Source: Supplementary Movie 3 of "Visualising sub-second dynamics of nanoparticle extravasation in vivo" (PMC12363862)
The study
The authors inject lanthanide-based upconversion nanoparticles into the circulation of live, anaesthetised zebrafish larvae, and track single particles relative to the vessels to study vascular permeability and transport routes.

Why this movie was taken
It follows nanoparticles in the brain of a 3 days post fertilisation Tg(fli1a:EGFP) larva, including particles that have already left the vessels. Magenta: nanoparticles, imaged by wide-field microscopy under 980 nm excitation (the study records at 20 frames per second). Yellow to green to blue-green: EGFP-labelled vessels from a confocal Z-stack, colour-coded by depth; colour means depth, not a second marker, and the vessel image is an overlay on the particle time series. The particle coating is not stated for this movie. Single panel; a clock at the top (minutes:seconds) runs from 00:00.00 to 01:43.72. Scale bar 10 µm according to the caption.

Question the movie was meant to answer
How do individual nanoparticles outside the vessels behave in the brain over time?

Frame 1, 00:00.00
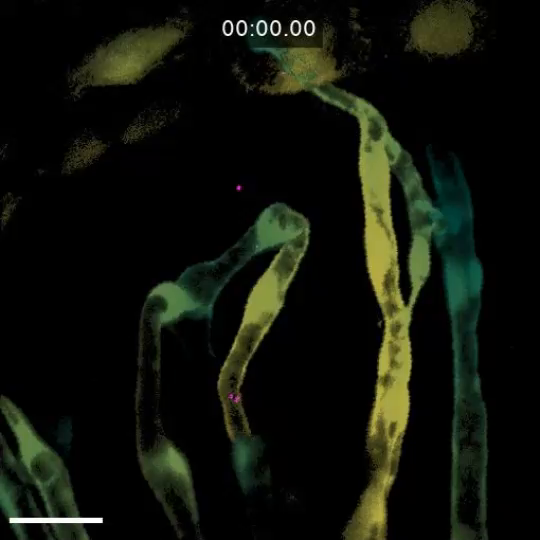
Brain capillaries at 3 days post fertilisation are lined by a thin endothelium that carries blood while still building its barrier. In other zebrafish larvae of this age, endothelial tight junctions already stopped gold nanoparticles, while vesicular transcytosis was still high and was suppressed by about 4 to 5 days, with rare sudden bursts of leakage (PMC6726461). A circulating particle would therefore more probably cross through an endothelial cell or at a transient break than through a sealed junction. fli1a-driven EGFP fills the endothelial cells here: broad bright swellings are probably cell bodies around nuclei, and thin walls flank darker lumens. A hooked capillary bends back on itself next to a straighter vessel with a side branch, and a fine process from the hook is probably an endothelial protrusion. The unlabelled space between vessels is brain tissue, full of neural cells and extracellular gaps.

One nanoparticle spot lies in that tissue, about 3 to 4 µm beyond the hook's bend by the stated scale bar, so it has apparently left the circulation. A small group overlaps the lower limb of the hook, and a much fainter signal sits at the inner wall of the far limb near the bend; either could be in the lumen, at the wall, or inside an endothelial cell, because the wide-field particle signal cannot fix its depth. The coming motion will test whether each is free, confined, bound or carried by a cell. The vessel overlay cannot report wall movement or flow.

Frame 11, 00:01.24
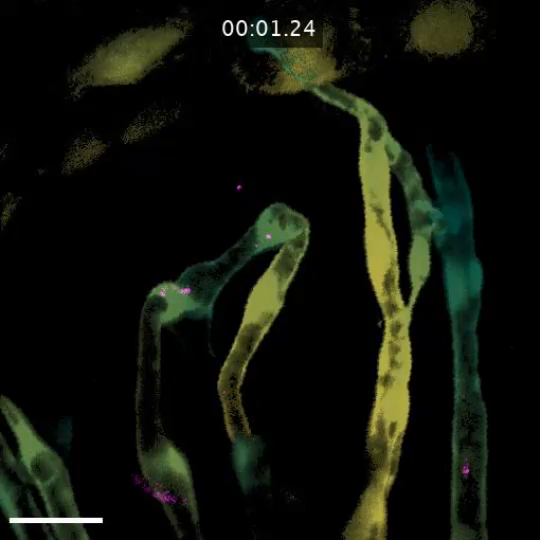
Two kinds of particle behaviour separate within about a second. The particle in the brain tissue beyond the hook's bend stays where it was, shifting by only about 0.1 µm, so something in its surroundings holds it. A narrow extracellular gap, adhesion to matrix or a membrane, or uptake by a cell that is not moving are all possible; a freely diffusing nanoparticle would probably have wandered micrometres in this time.

Signals within the vessel outlines instead turn over. The group on the hook's lower limb breaks up within half a second and is almost gone, so most of it was probably not firmly bound. New signals appear at the hook's bend and far corner, and in the deeper neighbouring vessel. Blood flow most likely carries these particles, though passage through focus also contributes, and flow direction cannot be read. A smear crossing the hook's other limb extends beyond its wall; motion blur, defocus or overlay mismatch could explain this, so it is not evidence of leakage.

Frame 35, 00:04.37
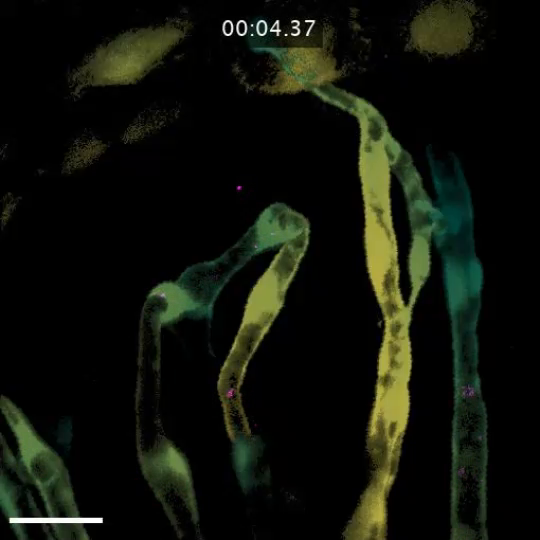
The brain-tissue particle is still held, shifting by no more than about 0.1 µm over another three seconds. This strengthens the case for confinement or binding, but does not separate a tight extracellular gap from adhesion or uptake by a stationary cell.

The hook's lower limb now looks more retentive than I suggested: signal repeatedly fades and returns at the same kink, strongest near 2.8 s and again by 4.4 s, so the earlier group's loss need not mean it was unbound. Upconversion particles generally do not blink, so particles tethered to the endothelium or inside it may be moving in and out of focus; successive particles slowing at this kink would look similar.

Elsewhere particles still come and go. The smear across the other limb vanished within half a second, leaving no deposit outside the wall, which fits a passing particle better than leakage. Signals at the bend and in the deeper vessel change place without a readable flow direction.

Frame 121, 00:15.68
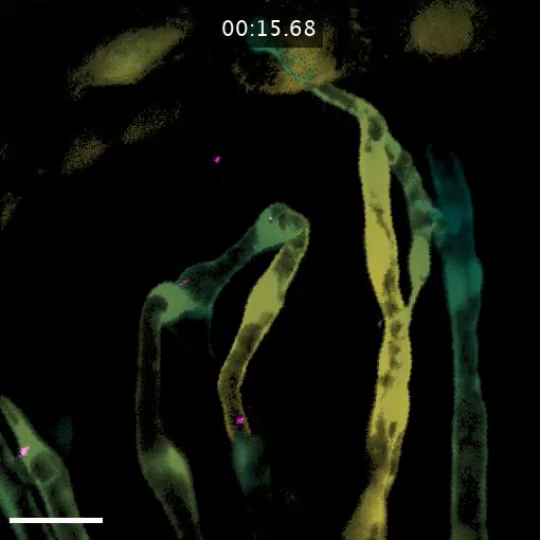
The brain-tissue particle was pausing, not permanently anchored: it has now made a directed run. It stays put until about 8.0 s, then travels nearly straight away from the hook's bend, covering about 3.3 µm at roughly 1.4 µm/s by 10.4 s before slowing. By 12.3 s it has moved about 4 µm in total, and it holds the new position through 15.7 s. Its signal more than doubles during the run, peaks near 10.4 s and falls back as it stops, so it probably also passed through a different depth. A faint signal at the hook's inner wall recurs in the same place, arguing against whole-tissue drift.

The pause, straight run and renewed pause fit motor-driven transport along microtubules: upconversion-labelled cargoes in cultured mammalian neurons also stop and go, at average speeds of a few µm/s at 37 °C (PMC11785820). The particle is therefore probably in a vesicle inside an unlabelled neural or glial cell, or a macrophage; some brain cells do take up leaked tracer at this age (PMC6726461). A brief fluid displacement along a narrow gap remains possible; simple diffusion or attachment to fixed matrix explains this poorly.

In the hook's lower limb, signal now lies about 3 µm beyond the kink, weakening my case for tethering there.

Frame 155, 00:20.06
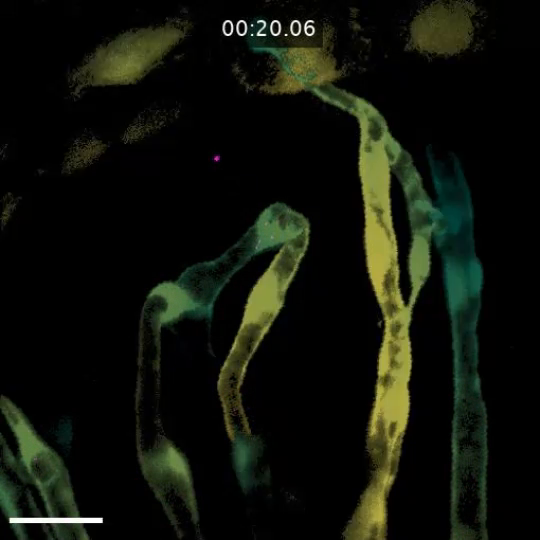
The brain-tissue particle has settled into a second pause. It stays within about 0.1 µm of where its run ended, so it has now been held for roughly 8 s, as long as the initial rest we saw. It has not slid back toward the hook, which argues against a brief elastic push of the tissue. A vesicle whose motors have detached, stalled or reached a microtubule end, or that is tethered to actin, would pause like this. Lodging in a new extracellular gap remains possible, and without a cell label the host cell is still a guess.

Vascular particles keep turning over. The bright signals in the hook's lower limb and in the vessel beside it are gone within 0.8 s. The deep vessel shows scattered signals between about 16.5 and 19.8 s, and the hook's wide far limb and bend light up at changing sites from about 17.7 to 19.3 s, as expected for passing particles. In the lower limb, fainter signals return at most views between about 16.7 and 19.3 s, scattered over about 1.5 µm rather than fixed, which suggests slowed or successive passages more than one tether.

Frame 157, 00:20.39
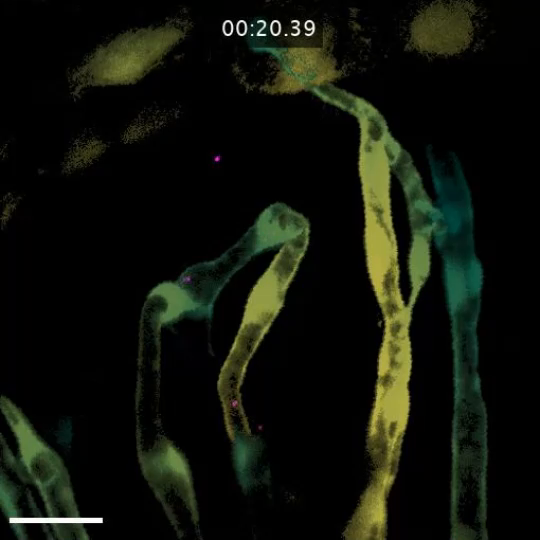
The brain-tissue particle is still parked within 0.1 µm, so this third of a second does not test the vesicle-transport idea further. The change is in the hook: compact signals appear in its wide far limb and strengthen in the lower limb, about 2 µm beyond the kink and 0.8 µm from the faint signal just before. That could be one particle moving or refocusing, or another arriving.

Their compactness is informative. Blood in the larval zebrafish midbrain averages about 0.5 to 0.6 mm/s in other work (PMC3419171), so at 20 frames per second a particle carried at that speed would smear over about 25 µm unless the exposure was very short. These are therefore probably moving far more slowly than the mean flow, near the wall, between heartbeat-driven surges, in a poorly perfused segment, or briefly adhering.

A weaker spot also appears about 1.3 µm outside the lower limb, beside the hazy deeper vessel segment. It could be a new extravascular particle, but one in that deeper segment or overlay mismatch is equally possible. No crossing is visible; persistence there would strengthen the extravascular reading.

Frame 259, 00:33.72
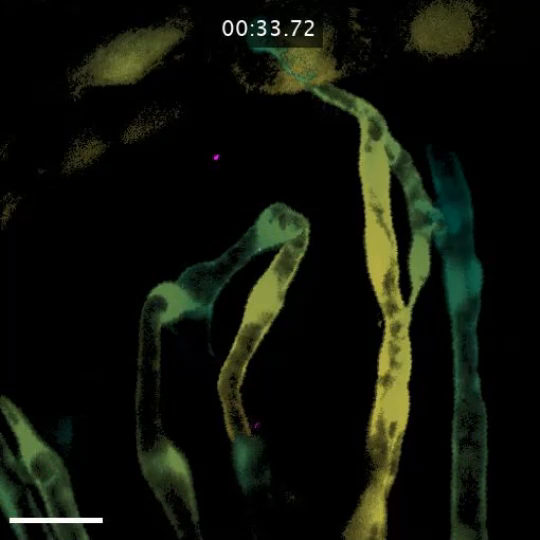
The brain-tissue particle remains in its second pause. It has drifted only about 0.2 µm farther from the hook in 13 s, so it has been held for about 21 s since its run. Such slow creep could be jostling inside a host cell or a small tissue shift. It fits a parked vesicle but does not confirm one.

The endothelium now shows a clearer sign of retention. The faint signal at the inner wall near the hook's bend, present since the opening view, has not been carried off; between about 22 and 34 s it brightens and creeps roughly 0.4 µm along the wall toward the bend, while brighter clusters around it at 24.8 and 29.2 s fade by the next views. One or more particles have probably adhered to the vessel wall or been endocytosed, while others pass; a particle already just outside the wall would look the same, and nothing is seen crossing.

The spot beside the lower limb fails the persistence test: it fades by 24.8 s, is absent from 27 to 31 s, then reappears about 0.5 µm from its earlier site. Passages through the deeper segment now seem likelier than a fixed extravascular deposit, although a particle moving in and out of focus remains possible.

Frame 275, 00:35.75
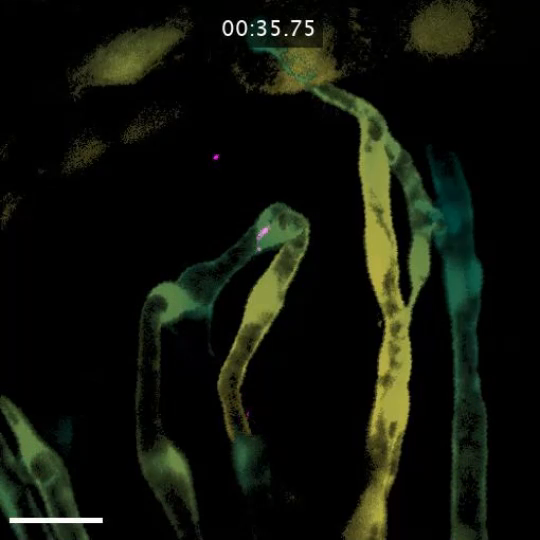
The endothelium near the hook's bend is still holding something while other particles stream past. The faint inner-wall signal stays within about 0.2 µm over these two seconds, and has now been retained near this place since the movie began, so firm adhesion or uptake into an endothelial vesicle remains likely. Around it, a compact signal appears in the bend at 34.96 s, a scattered streak about 3 to 4 µm long fills the wide far part of that limb at 35.49 s, and an elongated cluster brightens near the bend at 35.75 s. One particle would have to travel about 10 µm and reverse to make that sequence, so separate passages are simpler, and flow direction stays unreadable. Brief signals in the deep neighbouring vessel also fit passage.

The spot beside the lower limb disappears by 34.50 s, and a signal lies at that limb's edge by 35.75 s, about 1.5 µm away. Those views cannot be linked into a wall crossing.

The brain-tissue particle stays parked, now about 23 s after its run.

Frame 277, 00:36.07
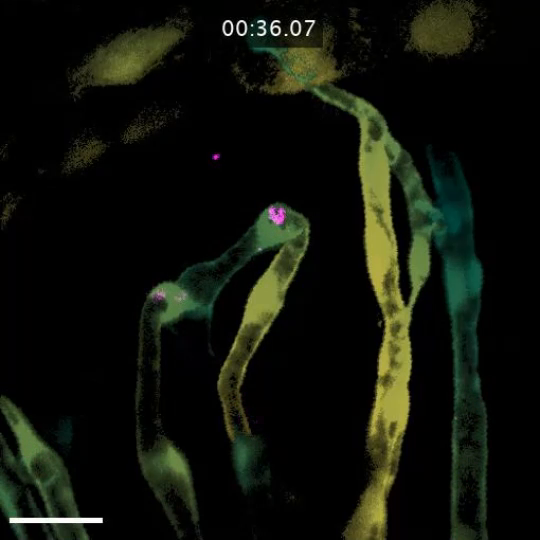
Blood is probably delivering several particles through the hook at once. In this third of a second, a strong signal appears at the top of the bend while two weaker ones appear about 15 µm along the vessel, at its far corner. Their simultaneous presence supports separate passages. The elongated cluster seen at the bend is gone from its site; it may have moved about 2.3 µm to the top, roughly 7 µm/s, which is slow for capillary flow, but a new arrival would look the same. The bend signal is patchy and nearly 2 µm wide rather than streaked, so it is probably a defocused particle or a small group at a different depth, not a fast one.

The endothelium's inner-wall signal persists within 0.1 µm as the brighter cluster beside it disappears, again favouring adhesion or uptake there. The signal at the lower limb's edge is gone, leaving no lasting deposit. The brain-tissue particle stays parked.

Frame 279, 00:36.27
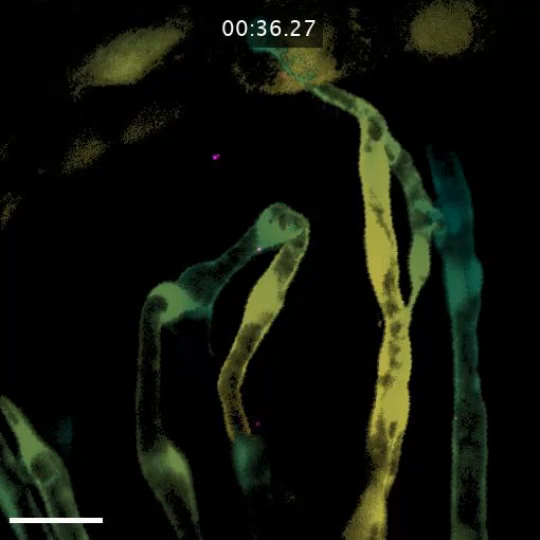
Blood has probably swept the hook clear of its passing particles within 0.2 s. The strong patch at the top of the bend and the two weaker signals at the far corner are all gone, and none leaves a deposit at the wall or in the tissue beyond it, so that patch was not firmly adhered in view. Movement out of focus would look the same, and with no track between the views, speed and direction stay unreadable.

Against that clearance, the endothelium's inner-wall signal stands out as the only one left in the hook, in the same place within about 0.1 µm. It therefore does not depend on passing particles nearby, which supports adhesion or uptake there.

A weak spot is back about 1 µm outside the lower limb, beside the hazy deeper segment. Its intermittent return still fits passage through that segment or shifts in focus, not a demonstrated exit. The brain-tissue particle stays parked.

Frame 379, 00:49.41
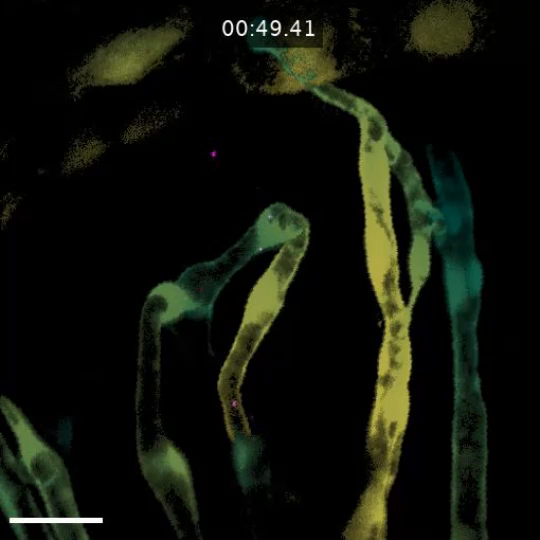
The brain-tissue particle has made a small outward step. It holds still until about 40.8 s, shifts roughly 0.4 µm farther from the hook by 44.9 s, then stays there within about 0.1 µm. The move continues the heading of the earlier run, while the endothelium's inner-wall signal stays within about 0.1 µm, so whole-tissue drift is unlikely. A vesicle briefly re-engaging motors could do this, but so could jostling within a host cell or a fluid-filled gap.

In the hook's lower limb, signals appear at the wall at 38.6 and 42.8 s and nearly vanish at 44.9 s; a bright one then stays within about 0.6 µm from 45.2 to 45.7 s before going, and another overlies the lumen by 49.4 s. Remaining so long in one place is far too slow for flow and favours brief adhesion. The vessel seems to dip to a deeper level here, so particles carried partly along the viewing axis could also look compact and fade in and out of focus. No wall crossing is demonstrated. Scattered signals by the other limb's base at 38.6 s vanish within about 2 s, leaving no deposit.

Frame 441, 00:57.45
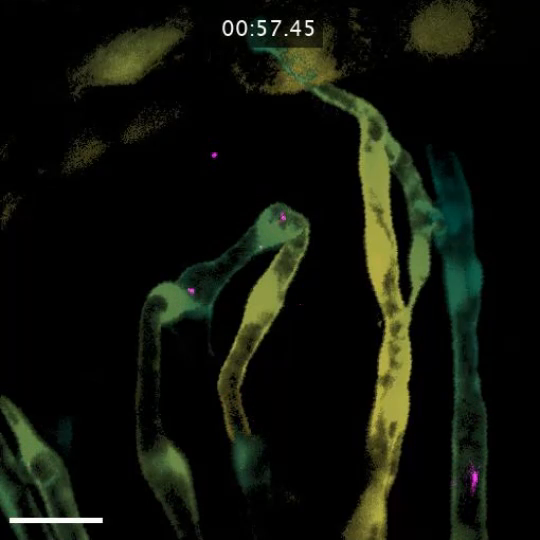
Blood keeps delivering particles while the brain-tissue particle stays parked, within about 0.2 µm of where its small step ended. That step therefore did not start another run, which fits a vesicle tethered or stalled between transport episodes, though a tight extracellular gap remains possible.

The deep vessel gives the better sign of flow: signals appear at separate sites at 50.7, 53.3 and 56.1 s, then form a streak about 3 µm long parallel to the vessel at 57.5 s. A particle smeared by flow would do this, but so could a small cluster, and its direction stays unreadable.

In the hook's lower limb, signal vanishes and returns by 52.2 s within about 0.2 µm, modestly reviving brief retention there, then goes. Signals near the far corner also come and go before one returns at 57.5 s alongside another in the bend, probably separate passages. The endothelium's inner-wall signal remains.

A minute point in the tissue about 2 µm outside the hook flashes in a single view at 54.1 s and leaves only a dim, unchanging trace, so it is probably a recording artefact, not an extravascular particle.

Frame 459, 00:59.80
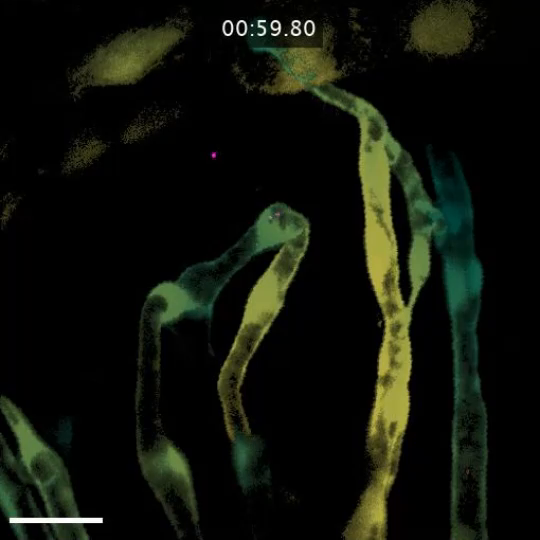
The particle held at the endothelium's inner wall appears to be letting go of its site. Its signal is clear through 59.0 s, all but gone at 59.3 and 59.5 s, and by 59.8 s only a trace is visible, about 0.6 µm away toward the middle of the limb. Detachment, the start of a move within the wall, or a change of depth would all look like this, and one faint view cannot separate them.

Blood has meanwhile carried most of the visible particles out of view, and the capillaries enter a quiet spell. The signals at the hook's bend and far corner, and the streak in the deep vessel, are all lost or nearly so within 0.6 s. Only weak returns follow, at the far corner at 59.0 s and the bend at 59.8 s. None leaves a deposit outside a wall, so passage or movement out of focus remains likelier than leakage.

In the deep vessel, faint signal recurs within about 1 µm of the streak's site at 58.0, 59.6 and 59.8 s. That slightly weakens my flow-smear reading: a loosely held particle near the wall is possible, although later particles crossing the same focal region would look similar. The brain-tissue particle stays parked within 0.1 µm.

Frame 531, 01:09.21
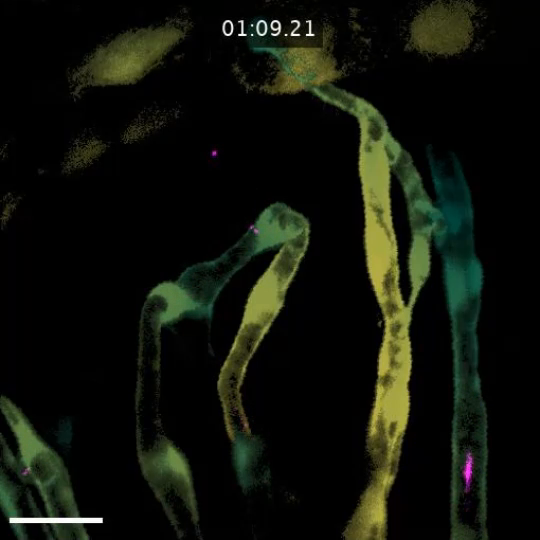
The particle released from the endothelium's inner wall is now followed across the hook's far limb to its outer wall. From 60.1 s a signal reappears less than 1 µm from the old inner-wall site, and from 61.4 s it advances steadily across the vessel, reaching the outer wall by about 64 s, at roughly 0.5 µm/s. The inner site stays empty, so one particle is much likelier than a second capture. Blood would have swept a free particle along the vessel, not slowly across it. Transport around the circumference inside an endothelial cell therefore fits well, but a perivascular cell or gap above or below the limb would project the same way, so the barrier need not have been crossed here. The particle then holds at the outer wall within about 0.3 µm through 69.2 s, when a second signal appears about 0.7 µm away.

Blood meanwhile brings short-lived signals to the far corner, and a brighter one to the bend at 67.6 s. In the deep vessel, a bright streak about 4 µm long lies along the axis at 69.2 s. A shorter signal was already there 0.26 s earlier, so a slowed particle or small cluster now seems likelier than one smeared by fast flow.

The brain-tissue particle stays parked, creeping only about 0.2 to 0.3 µm.

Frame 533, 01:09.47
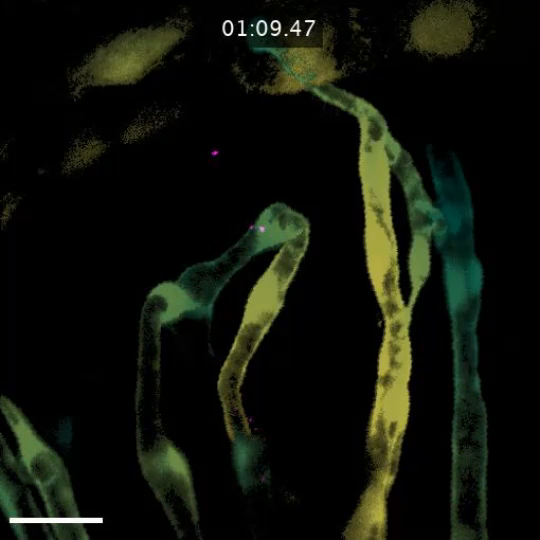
Blood has probably carried off the particle in the deep vessel: its bright 4 µm streak vanishes within 0.26 s, leaving nothing on the wall. It had been at the same level in the view before the streak, so a briefly slowed particle or cluster moving on fits better than a single fast one; loss of focus would look the same and the direction is still unreadable.

At the hook's outer wall, the retained particle and its neighbour behave differently. The retained particle stays within about 0.1 µm, consistent with adhesion or uptake. The neighbour's site empties, and a brighter signal lies about 0.8 µm farther in, over the endothelial swelling. That neighbour was seen at its earlier site in one view only, so it is probably a passing particle, or two successive ones, and need never have been held.

Faint signals reappear beside and beyond the lower limb, where flicker over the deeper segment has come and gone before, so they do not show exit. The brain-tissue particle stays parked within 0.1 µm.

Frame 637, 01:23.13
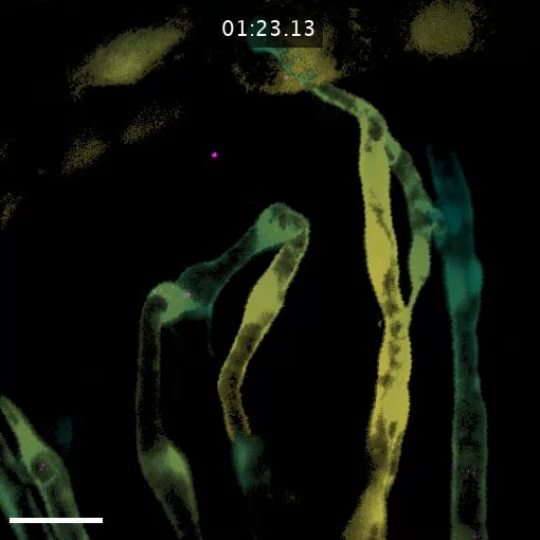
The particle that had reached the hook's outer wall now leaves the vessel's outline and moves into brain tissue, the clearest outward movement of any particle so far. It stays at the wall until about 70 s, brightens more than twofold, then advances about 0.9 µm by 73.2 s. It pauses until about 76 s and advances another 1 µm by 79.8 s, on nearly the heading it had while crossing the limb. Each advance runs at about 0.3 µm/s, far too slow for flow. Slow stop-and-go vesicle transport in a perivascular cell, or movement through a narrow gap, could explain this. An endothelial process too thin to see could still hold it, and without depth the moment it passed the endothelium is unknown. It dims and is lost by about 80 s, probably by leaving focus. The neighbour over the swelling is gone by 69.7 s while the outer particle is seen continuously, so the two did not exchange places.

The parked brain-tissue particle jerks about 0.5 µm back toward the hook at 74 to 75 s and mostly recovers by 80 s. The other particle slips back only about 0.2 µm then, so a shared tissue movement explains part of it at most. Brief signals at the bend, lower limb and far corner, and later in the flanking vessels, fit continued passage in blood.

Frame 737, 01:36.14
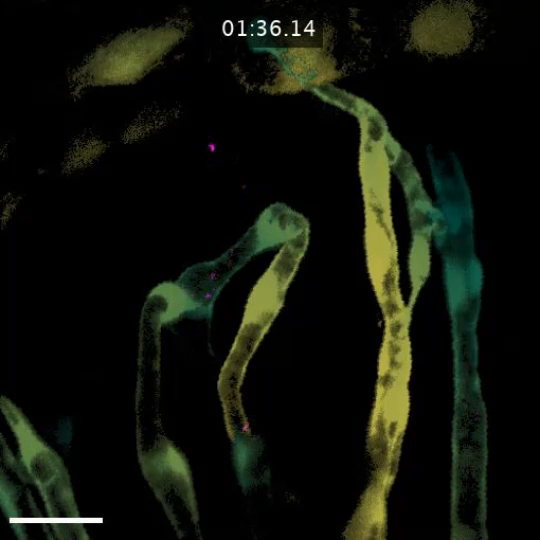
A weak particle signal has moved farther out through the tissue beyond the hook's bend and then stopped, probably the one I called lost by about 80 s. It recurs at 85.8 s, a little over 2 µm beyond the vessel wall, and by 90.5 s lies about 3.3 µm out, having covered roughly 1.2 µm at about 0.3 µm/s. It then holds that place within about 0.2 µm to 96.1 s. The heading and speed continue the earlier advances, though gaps leave its identity unproven. Repeated presence so far from any labelled wall strengthens the extravascular reading, and advance followed by rest now describes this particle as well as the brighter one.

The brighter brain-tissue particle stays parked until 89.6 s while the weak one advances, so that stretch is not shared drift. It then creeps outward by about 0.2 µm and shifts a further 0.3 to 0.5 µm after 94.6 s, becoming patchy and crescent-shaped, probably as it changes depth. Renewed vesicle transport or movement along a gap would fit; the weak particle edges outward slightly at the same time, so some shared tissue motion is possible.

In the hook's lower limb, signals recur within about 1 µm, again allowing loose adhesion or repeated passage. Scattered signals in the far limb at 96.1 s suggest fresh arrivals in blood.

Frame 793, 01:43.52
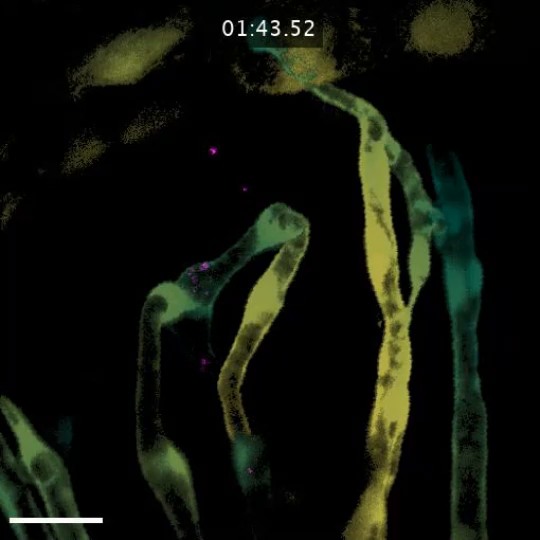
The two particles in the brain tissue now share a small movement. The brighter one makes a brief outward excursion of about 0.4 µm at 99.3 to 99.6 s, then by about 100.1 s both lie about 0.2 µm nearer the hook than over the previous few seconds. Tissue or larval movement explains a shared shift better than two independent vesicles reversing together, so some of the brighter particle's late outward shift that I attributed to renewed transport was probably tissue motion too. Its early micrometre-scale run remains distinct.

The weaker particle makes no further advance and becomes brighter and more compact from about 100.4 s, probably coming into focus. Its persistence beyond the hook strengthens the extravascular reading, though when it passed the endothelium is unknown.

Blood still delivers transient particles: signals in the hook's wide far limb come and go until about 101 s, and a new scattered group arrives by 103.5 s. A signal also recurs about 1 µm beyond the tip of the endothelial process, at 101.4, 102.2, 103.3 and 103.5 s, within about 0.7 µm. It could be another extravascular particle near the focal limit, or one in something out of focus.

